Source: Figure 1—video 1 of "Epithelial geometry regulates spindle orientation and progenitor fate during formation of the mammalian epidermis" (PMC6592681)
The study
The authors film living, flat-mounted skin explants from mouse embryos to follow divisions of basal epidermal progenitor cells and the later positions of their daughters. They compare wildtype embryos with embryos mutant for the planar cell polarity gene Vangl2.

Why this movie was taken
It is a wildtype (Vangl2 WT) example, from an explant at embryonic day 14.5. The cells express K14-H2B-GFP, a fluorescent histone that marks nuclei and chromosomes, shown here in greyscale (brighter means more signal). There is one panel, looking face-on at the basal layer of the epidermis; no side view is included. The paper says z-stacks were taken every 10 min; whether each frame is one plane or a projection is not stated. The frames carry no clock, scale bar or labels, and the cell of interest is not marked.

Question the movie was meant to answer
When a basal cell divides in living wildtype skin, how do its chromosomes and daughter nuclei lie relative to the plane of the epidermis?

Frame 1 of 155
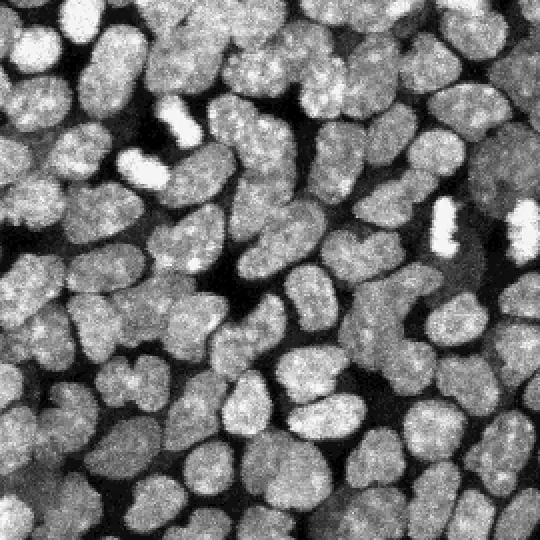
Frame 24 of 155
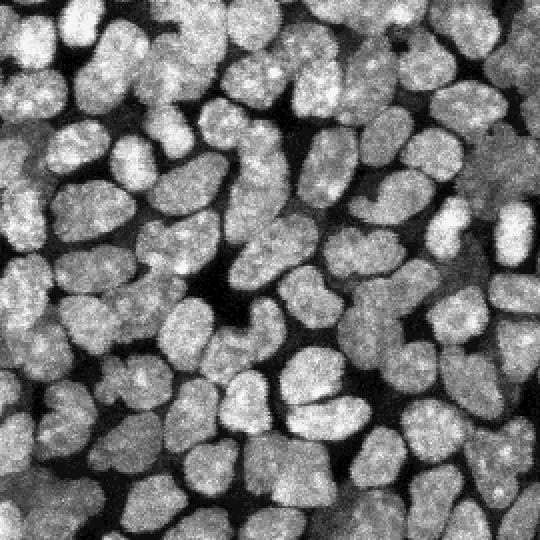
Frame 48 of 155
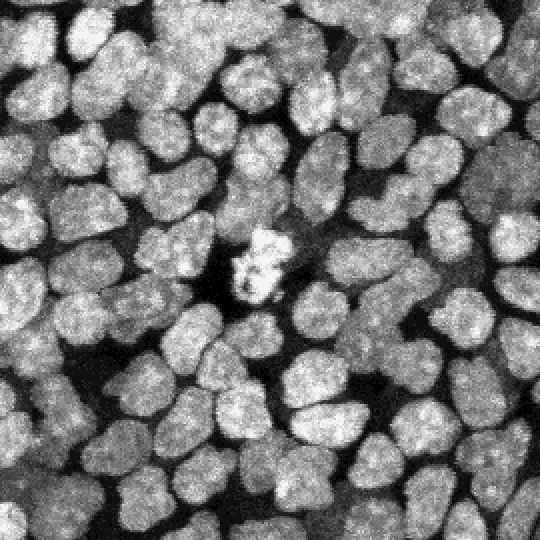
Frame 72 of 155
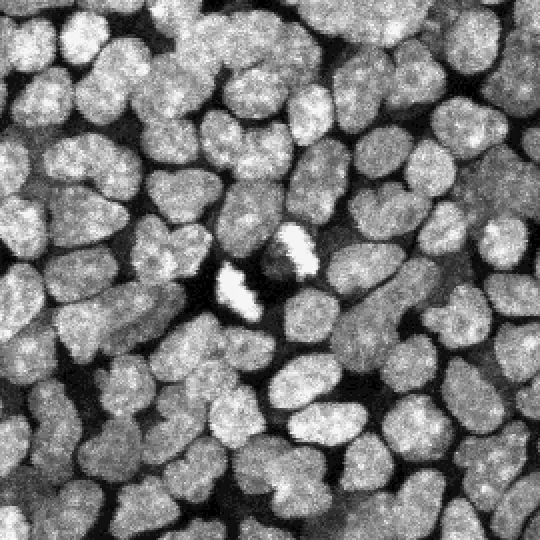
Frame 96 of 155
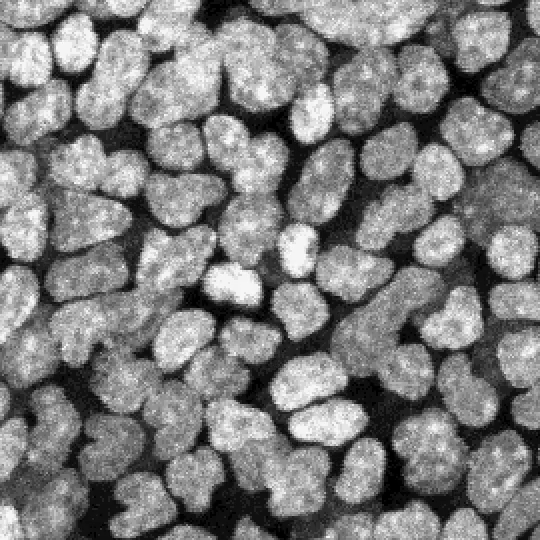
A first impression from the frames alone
Metaphase plate rotates in the plane in a direction that brings the spindle back toward the former nuclear long axis. Seen: before mitosis the nucleus is a long oval. The first plate (frame 56) implies a spindle axis clearly off that long axis. At frames 60 and 69 the plate turns progressively one way, and at 72 the sisters part close to the old axis. The notes record the turn and the final match separately; together they suggest the rotation reduces an initial error. Inference: the cell may keep a memory of its interphase axis (cell shape, neighbour contacts or polarity cues) and correct the spindle within the sheet during the metaphase wait. Random spindle rocking that happened to stop near the axis, or drift of the whole cell, could give the same result in one cell.

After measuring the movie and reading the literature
Turning chromosome plate ends along former nuclear axis
In one clearly measured living mouse skin cell (1 of 1, plus a second, poorly measured one), the lined-up chromosomes turned about 20 degrees within the tissue sheet before separating and ended along the direction the nucleus pointed before division; this fits known spindle behaviour, and it cannot show that the turn is a correction.

What cannot be settled comes first: calling this a correction needs many cells, a membrane label, faster sampling and shuffled pairings, and these files offer one good wildtype cell, one poor one and one mutant division that did not turn.

Before a skin cell divides it rounds up, yet it commonly splits along the axis it had beforehand. The first reader saw a chromosome plate turn toward that axis and suggested memory.

The turn is real. The film holds 26 distinct images, so the evidence is three plate images and one anaphase. The nucleus beforehand is a long oval at 31-38 degrees, by threshold and by jittered hand outline. The plate implies a spindle at 15, 23, then 34 degrees, and the sisters part at 36 and then lie at 32-33. The first plate touches a neighbour; at its least favourable value the turn is about 13 degrees, not 19. Surrounding tissue turned about one degree at most per step, with a ten-degree test recovered exactly. The plate turned within the cell or with the cell, not with the sheet.

A second cell turned the same way: spindle at about -12, then 4, then sisters at 22, 15 and 22 degrees. Its nucleus lay at 32-35 degrees in two outlines and 57 in a third, among overlapping nuclei, so it stopped short, and the sister line slipped back once. A planar division in the mutant movie turned five degrees or less, with no interphase image. A planar cell in Figure 1B seems by eye to turn the other way.

Two cells turning toward their axes would happen one time in four by chance. Without a membrane, memory of interphase shape cannot be separated from present shape, space or neighbours. Without a side view, some tilt remains possible.

The source paper has both halves. It says chromatids on the plate continue to rotate before separation, an instability, and that planar divisions follow the longest axis in the sheet. The figures I opened do not compare the turn with the earlier axis; the others went unopened. In Xenopus epithelium, tracking of 100 cells showed spindles rotating after metaphase until parallel to the cell's long axis (described in PMC5839792). Mouse epidermis is known to correct tilt at telophase (PMC6959978).

The best reading is ordinary long-axis spindle rotation, about 60 percent likely, with chance rocking the main rival.

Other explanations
1. Undirected spindle rocking that stopped near the axis by chance, about 30%. For: three plate images at 10 min; the paper calls it 'instability'; two of two cells turning toward an axis has chance 1 in 4; the second cell stops short; in Fig 1B the planar cell seems, by eye only, to turn the other way between metaphase and telophase, with no clear nuclear axis. Against: one-way turn and a close end match in the central cell.
2. Spindle follows the mitotic cell's present shape, free space or neighbours, not an interphase memory. This is a version of the best explanation, not separable here. For: a dark space lies lower left, where one daughter goes; metaphase stress reorients fly divisions (PMC11165716); neighbour long axes proposed to guide planar divisions in mouse skin (PMC5431842). Against: nothing here.
3. Tissue rotation or drift, under 2%: 1.1 deg or less per step.
4. Tilt out of plane or a merged neighbour faking the angles, about 8%. For: no XZ view; merging affects the first plate and the interphase mask. Against: plates look narrow and edge-on; the sister line is an independent measure.

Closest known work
Nearest opened: PMC5839792 (passages), which summarises Larson and Bement 2017: in 100 Xenopus epithelial cells spindles rotate slowly after metaphase until parallel to the cell's long axis. Same behaviour; differs in tissue and in using cell outline. The 2017 paper itself was not found. What is left as new: following it in single mouse basal cells against the earlier nuclear axis, in one good cell.
PMC6592681 (source, opened in passages): plate rotation and long-axis planar division, stated separately.
PMC6959978 (opened): mouse epidermis, metaphase plates randomly tilted, telophase correction; concerns tilt, not heading within the sheet.
PMC5431842 (opened): mouse skin planar divisions aligned with neighbours' long axes; no rotation followed in the passages read.
PMC11165716 (opened): fly embryo; stress reorients division in metaphase.
PMC12193269 (opened): cultured cells; prometaphase axis predicts better than interphase axis.
PMC7521479, PMC6381790 (abstracts only): interphase-axis orientation; tricellular junctions in Xenopus.

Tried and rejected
Tissue rotation and drift (ring registration with positive control): rejected. Watershed outlines of interphase nuclei: failed or over-split, replaced by thresholds and jittered hand outlines. Reading the frame 48 chromatin mass (65-83 deg) as a plate, which would enlarge the turn: rejected, chromosomes not yet aligned. Mutant planar division: came out against (turn of 5 deg or less) but has no interphase frame. Divisions already in anaphase at frame 1 carry no plate information.

